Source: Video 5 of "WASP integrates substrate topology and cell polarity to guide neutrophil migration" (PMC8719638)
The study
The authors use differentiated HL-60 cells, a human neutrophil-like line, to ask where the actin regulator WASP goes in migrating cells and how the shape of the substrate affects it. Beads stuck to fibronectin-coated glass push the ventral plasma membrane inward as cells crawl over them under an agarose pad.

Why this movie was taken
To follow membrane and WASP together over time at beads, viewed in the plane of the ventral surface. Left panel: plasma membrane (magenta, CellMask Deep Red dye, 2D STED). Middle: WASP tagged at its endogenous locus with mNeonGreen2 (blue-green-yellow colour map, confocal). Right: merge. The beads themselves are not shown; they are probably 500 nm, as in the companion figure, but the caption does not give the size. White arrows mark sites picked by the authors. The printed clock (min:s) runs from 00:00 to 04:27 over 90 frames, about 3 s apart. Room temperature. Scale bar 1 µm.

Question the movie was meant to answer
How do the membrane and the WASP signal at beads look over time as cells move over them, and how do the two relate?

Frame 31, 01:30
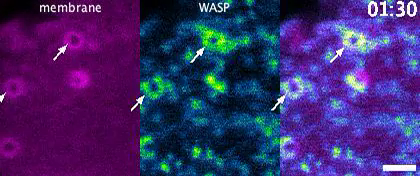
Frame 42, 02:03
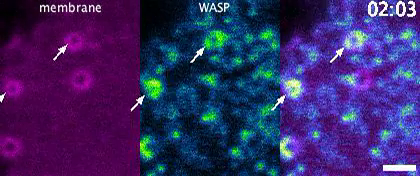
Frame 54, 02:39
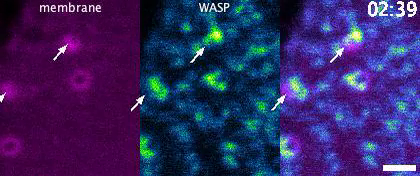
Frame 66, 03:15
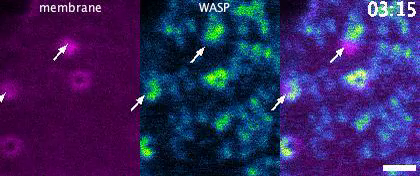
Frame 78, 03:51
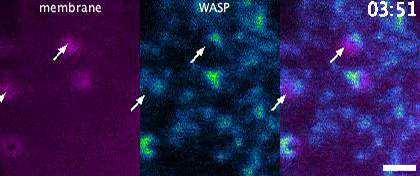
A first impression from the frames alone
Membrane pocket closes and reopens twice in this plane, each time after a WASP peak. Seen: WASP rises to a peak near 01:18, the dark core fills with membrane dye from about 01:21, WASP contracts to a short bar and falls, and the core reopens at 01:54-01:57. The sequence repeats with a peak near 03:15, filling from about 03:27 and reopening by 04:09-04:27. Neighbouring rings do not follow, so a global focus change is unlikely. Established: WASP activates Arp2/3, and branched actin can exert force on membrane. Inference: a bead invagination may be a local excitable unit in which membrane bending recruits WASP, actin squeezes or tilts the pocket, the bend changes, WASP leaves and the pocket relaxes. The peaks are about two minutes apart, but two cycles at one site do not establish an oscillator.

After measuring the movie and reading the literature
One bead pocket fills, opens and fills again
In one crawling neutrophil-like cell, 1 of 4 membrane pockets around beads filled in, reopened within about 3 seconds while its WASP was falling, then filled and partly reopened again, whereas the paper describes such pockets only as closing; whether this is a true neck opening is untested.

The tests that would settle what this is, xz imaging of the pocket, a bead channel, an actin channel and Arp2/3 inhibition, cannot be run on this movie. What follows is one pocket of four, in one cell.

A neutrophil-like cell crawling over a bead folds its lower membrane around it. The source paper says the fold goes from an open cup to a pinched neck, with WASP first coating the cup and then gathering at the neck (Fig. 3, Video 5 legend). The pocket present from the first frame, not arrowed by the authors, also goes the other way.

Seen. Its dark centre fills over frames 22-33, stays filled to frame 39 and is open in frame 40, about 3 s later: core/ring ratio 1.17 to 0.29 against a usual step SD of 0.117, with ring and background barely changed. It stays open for about 15 frames, fills again by frame 73 and then partly reopens over frames 80-85, to 0.62 and not to its earlier 0.20. Twelve definitions of the measure agree. One neighbour stays open throughout, two fill once and stay filled, and none steps at frame 39-40, so a focus jump is excluded.

Corrections. Filling begins before or at the WASP peaks (frames 27 and 67), not after them. At the first opening WASP is falling but 27-49% of its peak remains, and its minimum comes two to three frames later. The second reopening is slow, partial and accompanied by a sideways shift, and may be a tilt.

Inferred. The paper's xz imaging makes a narrowing neck the natural reading, so reopening suggests closure is reversible (about 45%). Against it: WASP level does not set the state. One pocket stays open with high WASP, two stay filled after losing it, as in Fig. S5B. A tilt (about 30%) or a membrane fold leaving the core (about 15%) remains possible. Excitability is not supported.

Other movies cannot test the membrane. In Video 4, bright steady beads do not clearly show so deep a WASP dip.

Novelty. The nearest paper is the source, which describes closing; I found no reopening in the text and figures I read. Related behaviour is in print: slow constriction with sudden release in phagocytic cups (PMC8585483), repeated WASP-dependent actin flashes on phagosomes (PMC2920849), and reversible pores in secretory cells (PMC10501449; PMC10761761). What is left as new is this single refilling pocket. Next: xz 3D STED of many pockets, scoring how often filled ones reopen.

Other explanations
1. Local tilt or height change of bead or pocket within the optical section (about 30%). For: the core fills off-centre in both phases; in the second the centroid shifts about 3 px and WASP sits about 8 px to one side. Against: in the first, the centroid moves <1.5 px and the ring stays put across the one-frame opening. Stronger for episode 2. Untested: needs xz.
2. A dye-labelled vesicle, fold or tubule over the core that leaves or bursts at f39-40 (about 15%). For: compact one-frame loss; total pocket dye about 345 to 306 at once, about 230 five frames after. Against: gradual filling, twice; no departing spot in the difference images.
3. Cell-wide change of front signal making WASP come and go (compatible with the best explanation, possible cause). For: Fig. 4F, WASP lost and regained on repolarisation. Against as the whole account: the other 3 pockets keep high WASP at f35-45 while this one is near its minimum.
4. Global focus, registration or splice (<3%): excluded by three neighbours, zero image shift, unchanged background.
5. Curvature-driven excitable oscillator (about 5%): two episodes at 1 of 4 pockets.

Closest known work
Nearest: PMC8719638 (source, opened): same system, neck closing with WASP at necks. Left as new: one pocket of four that reopens and refills.
PMC8585483 (opened, passages): macrophage cups constrict a target, then sudden release by 'popping' (about 24% of events on 1.4 kPa targets). Same: slow squeeze, sudden release. Differs: large soft IgG particles; no re-squeezing in the passages read.
PMC2920849 (opened, passages): repeated WASP/Arp2/3-dependent actin flashes around Cryptococcus phagosomes; cites flashes with Listeria and latex beads. Same: repeated WASP-linked activity at one particle. Differs: internalised phagosomes, hours, no neck.
PMC10501449 (opened, passages): Drosophila secretory vesicle pores expand, stabilise, constrict; some vesicles fuse and detach repeatedly. Same: reversible pore with branched actin. Differs: exocytosis; Arp2/3 expands the pore, myosin II constricts it.
PMC10761761 (opened, passages): review of pores seen by STED opening, constricting and closing; dynamin central.
PMC5013665, PMC9237132, PMC11166961: abstracts in search results only.

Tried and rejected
Global focus, drift or splice: rejected by neighbours and registration.
WASP dip as the bar leaving the measuring circle: rejected; dip and peak frames hold for radii 8-16 px, fixed or tracked.
One choice of core/ring definition: 12 combinations agree. The core-minimum metric is noisier and was replaced.
A fixed WASP-to-filling lag across pockets: rejected; only the oldest gives a clear one (10 frames, r 0.74, two episodes).
'Opens once WASP has drained' (my first wording): withdrawn, the minimum follows the opening.
High-gain views saturated; not used.
V4: first pass kept 9 beads; second listed 53 sites including scale-bar pixels, so no rate is claimed.

